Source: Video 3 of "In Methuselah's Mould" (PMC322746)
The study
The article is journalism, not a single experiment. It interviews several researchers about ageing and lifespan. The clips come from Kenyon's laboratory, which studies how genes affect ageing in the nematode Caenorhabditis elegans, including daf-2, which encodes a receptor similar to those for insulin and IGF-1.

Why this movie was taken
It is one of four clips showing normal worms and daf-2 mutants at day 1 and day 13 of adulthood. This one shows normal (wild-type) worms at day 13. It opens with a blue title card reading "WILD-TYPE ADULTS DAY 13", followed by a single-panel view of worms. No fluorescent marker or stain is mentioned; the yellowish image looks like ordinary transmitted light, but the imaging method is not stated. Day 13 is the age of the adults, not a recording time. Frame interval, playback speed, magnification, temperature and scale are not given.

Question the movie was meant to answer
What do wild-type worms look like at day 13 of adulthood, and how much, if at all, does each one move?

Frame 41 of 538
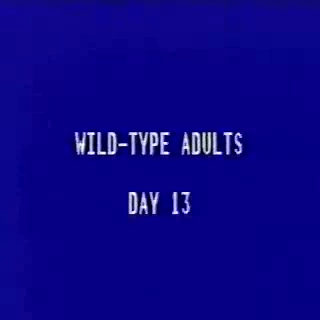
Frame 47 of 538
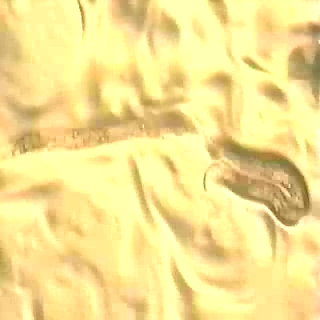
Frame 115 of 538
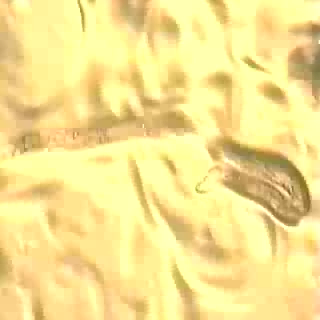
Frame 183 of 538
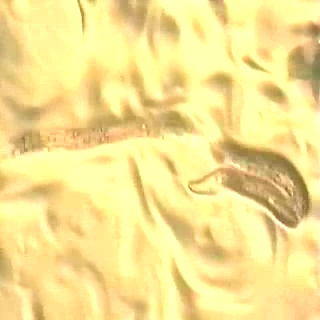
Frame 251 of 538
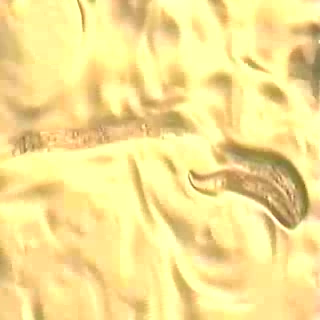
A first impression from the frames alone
The head swing appears to drift and slow before it locks, so the one-sided curl may be the end of a biased oscillation. Seen: the end is bent away from the far arm near frames 47, 92 and 154, but around 215-230 it only straightens or tips slightly away. Its returns toward the far arm deepen (123-138, 183-200, then 246 onward without reversal). In the sampled frames the away extremes become shallower and their spacing seems to lengthen from roughly 45 to 60 or more frames. Known: alternating dorsal and ventral head bends need opposing muscles to take turns, with inhibition limiting bend depth. Inference: one side gradually gained tone, or the other lost drive, before alternation failed. That differs from a sudden switch into a turn and could be a small-scale sign of ageing motor control. A normal steering bias leading into a deep turn is the main alternative. With only about four cycles in one animal, the trend is tentative.

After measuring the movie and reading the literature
Old worm's head swings drift into a turn
In the only living worm in this clip of 13-day-old worms, three successive head swings each start a little nearer its own tail before the head goes over the tail, which may be a slow deep turn, but nothing here shows that ageing or failing motor control is the cause.

Three things are missing first: a known frame rate, a second live day-13 wild-type worm, and any muscle or neural signal. The cause of what follows is therefore untested, and the graded drift was seen in 0 of the 3 other movies.

The living worm lies folded, its pale head end swinging beside its own tail half. The first reader thought the swing drifts, shrinks and slows before it locks, and proposed failing one-sided motor control.

The drift is seen in 1 of 1 moving worm. Against a tracked body axis the away extremes go from -76 to -67 to -47 degrees (frames about 97, 153, 225) and the toward extremes from -57 to -43 to -31 (79, about 135, 199), before a continuous sweep. The stage is steady to 0.2 px. The size depends on method: a fixed pivot gives less drift, the tracked pharynx point jumps 4 px near frame 127, and some nose points were placed by hand. Three ordered values per side could also be chance. Slowing is not established (away spacings 56 and 72 frames, toward 60 and 66). The swing does not shrink steadily (away strokes 19, 23, 16 degrees; toward 33, 36), and the last sweep is no slower than earlier ones.

The lock is not a complete arrest: the head continues over the tail. During the swings the near arm moves headward and the far arm toward the fold. Later the near arm moves 9 px, but the far arm and fold hardly move, so late crawling of the whole body is not shown.

In Video 4, 1 of 1 day-13 daf-2 worms swings its head away, back and away, then makes one unreversed curl over the tail and crawls off. The loose sequence is thus not confined to a failing worm. Against my reading, its last away swing was by eye the largest, it seems to follow a reversal, and its final stroke takes about 18 frames against about 120 here, if playback rates match. The day-1 clips contain no deep turn in the frames viewed.

I favour a slow deep turn with head swings on a growing bend (about 65%). The nearest paper opened, PMC5030097, describes deep turns as a body wave plus a head-curvature pulse; age-related head irregularity is also known. One-sided loss of drive is not excluded, but nothing here supports it. The source's text and only figure do not mention the swing. At most new is a turn entry stretched over about three cycles in one old worm.

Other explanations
1. Ageing motor control (rising tone on one side or lost opposing drive): about 10%. For: one old wild-type worm, monotonic drift of both extremes, far arm nearly still after the curl. Against: away strokes do not decline steadily (19, 23, 16 deg), final stroke not slower, a similar loose sequence in 1 daf-2 worm. Needs two-sided muscle imaging and many worms; cannot be run here.
2. Steering bias or response to the tail or food: about 12%; overlaps with the favoured reading. For: toward strokes exceed away strokes. Untested: no cue is visible.
3. Mechanical or geometric effect of body advance and near-arm rotation: about 5%. For: the near-arm axis turns from about -30 to -18 deg. Against: that rotation is opposite in sign to the head drift in the image.
4. Chance wander of few swings: about 8% for the drift (three extremes per side); much likelier for the apparent slowing (two or three intervals).
5. Image artefact: not for the drift as a whole (steady background, many frames), though pivot choice changes its size. It does explain the false excursions at 106-109 and 215-226.

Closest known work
Nearest opened: PMC5030097 (by keyword): C. elegans coiled and deep turns are a superposition of body wave and head-curvature pulse; in the escape response a head swing marks the start of the turn. Same: head swing then one large one-sided bend. Different: foraging and heat-escape recordings in many animals, with no graded multi-cycle drift and no day-13 wild type in the passages read. What is left as new: at most the stretching of turn entry over about three head-swing cycles, in one old worm.
PMC3604732 (by keyword): head movement becomes more irregular with senescence. Different: irregularity in forward movement at 3 images/s, not a drift into a turn.
PMC4854516 (by keyword): SMD facilitate and RME limit head bending; ablating RME increases amplitude. Different: not about age or progressive bias.
PMC6010301 (by keyword): SMDD ablation or loss of trp-1 and trp-2 gives ventral circling. Different: steady circling.
PMC7884385 (by keyword): bcat-1 knockdown causes age-dependent spasm-like curling, in liquid. Different: no head-swing trace.
PMC4656132 (by keyword): movement velocity declines with age; no head-angle drift in the passages found.
PMC8560089 (not opened; abstract opening only): bending and unbending differ in duration in ordinary undulation.

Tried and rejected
First automated nose tracker locked onto the far arm and background texture before about frame 140; discarded. Second failed at 106-109 and 215-226 and had single-frame spikes; replaced there by hand placement. Fixed-pivot angle not used alone because the neck moves; redone against the tracked axis, which itself has a 4 px jump between 123 and 131. Tested and not supported: stage drift, steady shrinking of the swing, complete arrest after the curl. Slowing: tested, too few intervals to decide. Not done: repeat scoring of the nose and a numeric trace for Video 4, whose timings are read by eye from every second frame. Searches gave no report of this exact drift, but they match only titles and abstracts of openly licensed papers.

